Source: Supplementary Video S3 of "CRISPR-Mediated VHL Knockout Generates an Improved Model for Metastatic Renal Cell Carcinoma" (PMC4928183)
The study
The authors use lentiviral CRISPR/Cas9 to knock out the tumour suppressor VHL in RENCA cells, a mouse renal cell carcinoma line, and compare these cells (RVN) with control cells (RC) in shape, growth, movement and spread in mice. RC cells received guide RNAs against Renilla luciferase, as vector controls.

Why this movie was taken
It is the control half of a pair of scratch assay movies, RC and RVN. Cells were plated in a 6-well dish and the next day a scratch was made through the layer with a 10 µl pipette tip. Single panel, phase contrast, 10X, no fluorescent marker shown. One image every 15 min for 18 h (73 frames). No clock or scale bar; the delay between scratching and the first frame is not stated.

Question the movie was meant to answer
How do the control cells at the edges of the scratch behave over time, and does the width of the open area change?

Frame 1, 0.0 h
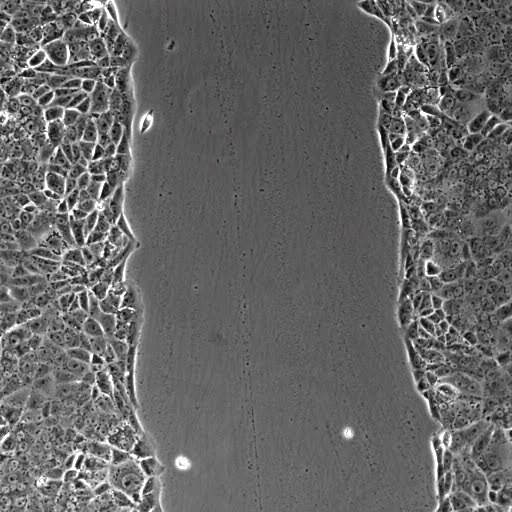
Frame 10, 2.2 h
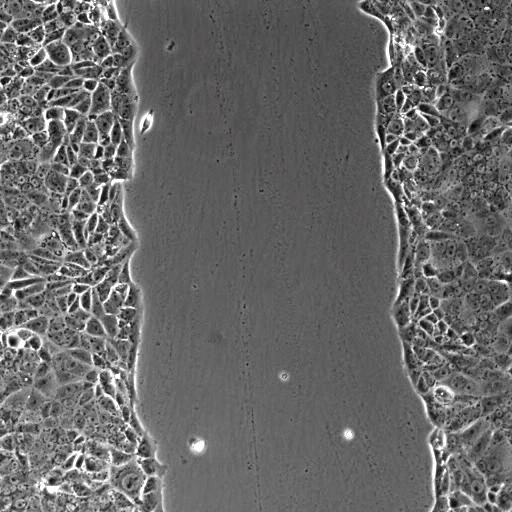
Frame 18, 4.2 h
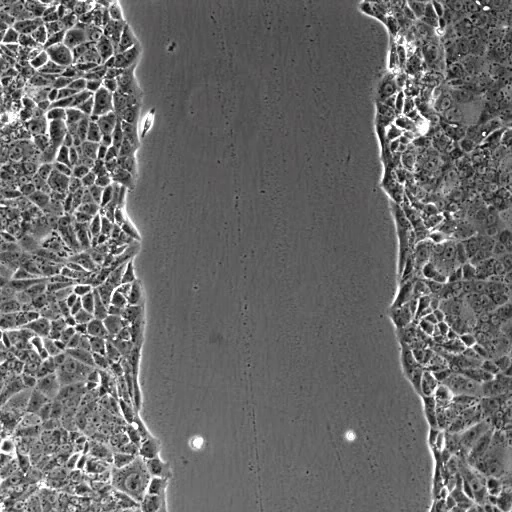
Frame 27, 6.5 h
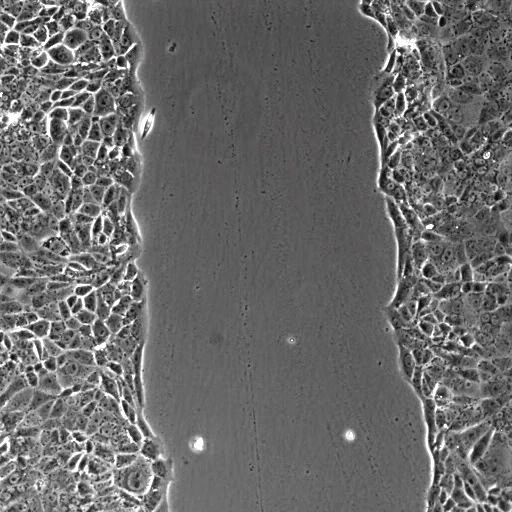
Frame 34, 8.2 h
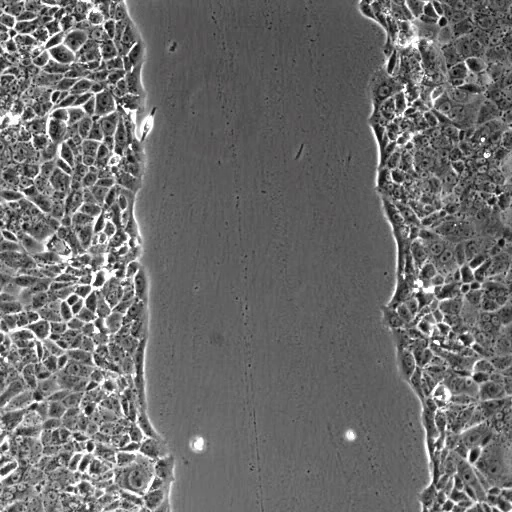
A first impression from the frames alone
A granule-rimmed ring with a clear centre matures inside the sheet and lasts for hours. Seen: at 0 h there is an irregular arc of dark granules beside a pale, blurred cell. By about 4.5 to 6.5 h the granules form a ring. By 9.5 to 11 h this is a nearly circular dark, beaded rim around a pale, smooth centre, about the size of a cell. It stays recognisable to the end with brighter borders, and a pale neighbour with a clear nucleus is distinct by about 13.8 h. Mitotic cells here resolve in about an hour and the one probable dying edge cell cleared within about 1.5 h, so neither explains it. Inference: it could be a cell with a giant vacuole, a cell inside another cell (entosis), a small lumen or dome, or a cell hole bordered by granules. The earlier notes do not describe it.

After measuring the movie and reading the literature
Dark granules in one cell form a ring
In one cell (1 of 1 followed) in a sheet of mouse kidney cancer cells, scattered dark granules gathered into a broken ring around a pale centre for several hours before the ring opened; the cause is unknown and nothing shows that it is more than an ordinary granular cell.

What cannot be tested comes first: this is one object in one unlabelled 10X movie (1 of 1), with no nuclear, membrane or z information. Its identity and cause stay open. The two automatic searches for similar rings failed their positive control, so frequency is unknown; by eye, 0 of 3 other movies showed a match in sampled frames.

The first reader did notice something real. Several cell rows behind the left margin, a beaded dark rim surrounds a pale centre about one cell wide, clearest at about 9-13 h. It can be followed through 73 of 73 frames, with drift of at most about 2 px. The best-supported change is that its dark granules gather into larger clumps; this growth is at the 89th to 97th percentile of 542 positions in the same sheet, depending on threshold. Granule number stays steady at 10-14.

Other parts of the description weaken. At 0 h there are already beads on several sides around a dark central body. The rim never stably closes, covering 25-58% of angles with no steady rise. The centre brightens, but no more than many sheet positions do (83rd percentile), and is 4-5 times more textured than the bare dish. From 13-14 h the lower rim opens, and by about 16 h two crescents remain in a wedge-shaped outline.

I first thought that the cell was squeezed as the sheet packed. That failed its test: apparent shrinkage reversed with segmentation settings, surrounding tracked points changed by -2 to +7% in enclosed area, and the count of cell-like dark spots nearby stayed flat. No cause is claimed.

The plainest reading (inferred, about 50%) is an ordinary granule-bearing cell whose granules redistribute around its central region and whose outline is deformed as neighbours round up and change shape. No nucleolus could be followed through the centre, so even this is not shown. Entosis in comparable monolayers lasts many hours but has a compact inner cell and crescent host nucleus (PMC5624876); neither is seen, though entry before the movie cannot be excluded. A vacuole, small lumen, overlap or dying remnant also remains possible.

The paper does not mention it. Fig. 3a shows this same field on Days 1 and 2, confirming the control movie, without resolving the ring; Fig. 2a and Supplementary Fig. S4 show no such ring. This is a single, probably ordinary cell, and interest is low.

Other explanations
Giant vacuole or fluid compartment, about 15%. For: pale, roughly round centre. Against: textured (4-5 times gap SD), darker disc inside, no fusing clear vesicles or burst seen at 15-min sampling; needs a dextran or LAMP1 test.
Cell-in-cell (entosis), about 6%. For: rounded figure with side crescents lasting hours, compatible with MCF7 stage durations of about 1, 7, 3, 3 and >24 h. Against: no entry seen, no compact inner cell, no crescent host nucleus, beads already there at 0 h; entry before the movie cannot be excluded.
Dying, extruding or residual cell, about 12%. For: granule clumping. Against: lasts 18 h without blebbing or ejection seen. Debris lying on top: less likely since it deforms with its neighbours' borders, although one bright particle does land on it at 0.5-3 h.
Small lumen, dome or overlap of cells, about 8%: cannot be excluded without z.
Hole in the sheet, about 5%: centre less uniform than the gap; bright halo mainly outside the rim.
Focus or contrast change alone, about 4%: sheet SD rises 44 to 58 with brighter borders and contributes, but gap specks show no matching trend after the first frames and granules visibly rearrange.

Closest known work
Nearest opened: PMC5624876, entosis in A431 and MCF7 monolayers; same: hours-long rounded figure in a tumour-cell sheet; differs: compact inner cell in a vacuole, crescent host nucleus and degradation, none seen here.
PMC3118192 (opened): drug-induced phase-lucent vacuoles that fuse and gather near the nucleus; differs: many vacuoles, drug, fusion.
PMC12185762 (opened): apical shrinkage by macropinocytosis in crowded Xenopus epithelium; differs: neither crowding nor shrinkage is established here.
PMC11239069 (opened): docetaxel-induced giant cells; no granule ring in the passages returned.
PMC12571905 (search abstract only): crowding-selected extrusion; none seen here.
Left as new: only that one untreated-control RENCA cell showed a temporary, broken granule ring; no new process.

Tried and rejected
My own first reading, that the cell contracts because the sheet packs, was tested and withdrawn: area change depends on segmentation settings, and neither the local polygon nor the cell-like count shows compression. Centre brightening is within the range of other sheet positions (83rd percentile). Automatic ring-centre tracker snapped onto halos, not used. Template and granule-coverage ring searches failed the positive control, so no count or absence is claimed. Bare-hole reading disfavoured on texture. Drift too small to explain the change. The 542 comparison positions are fixed and overlapping, not tracked independent cells.

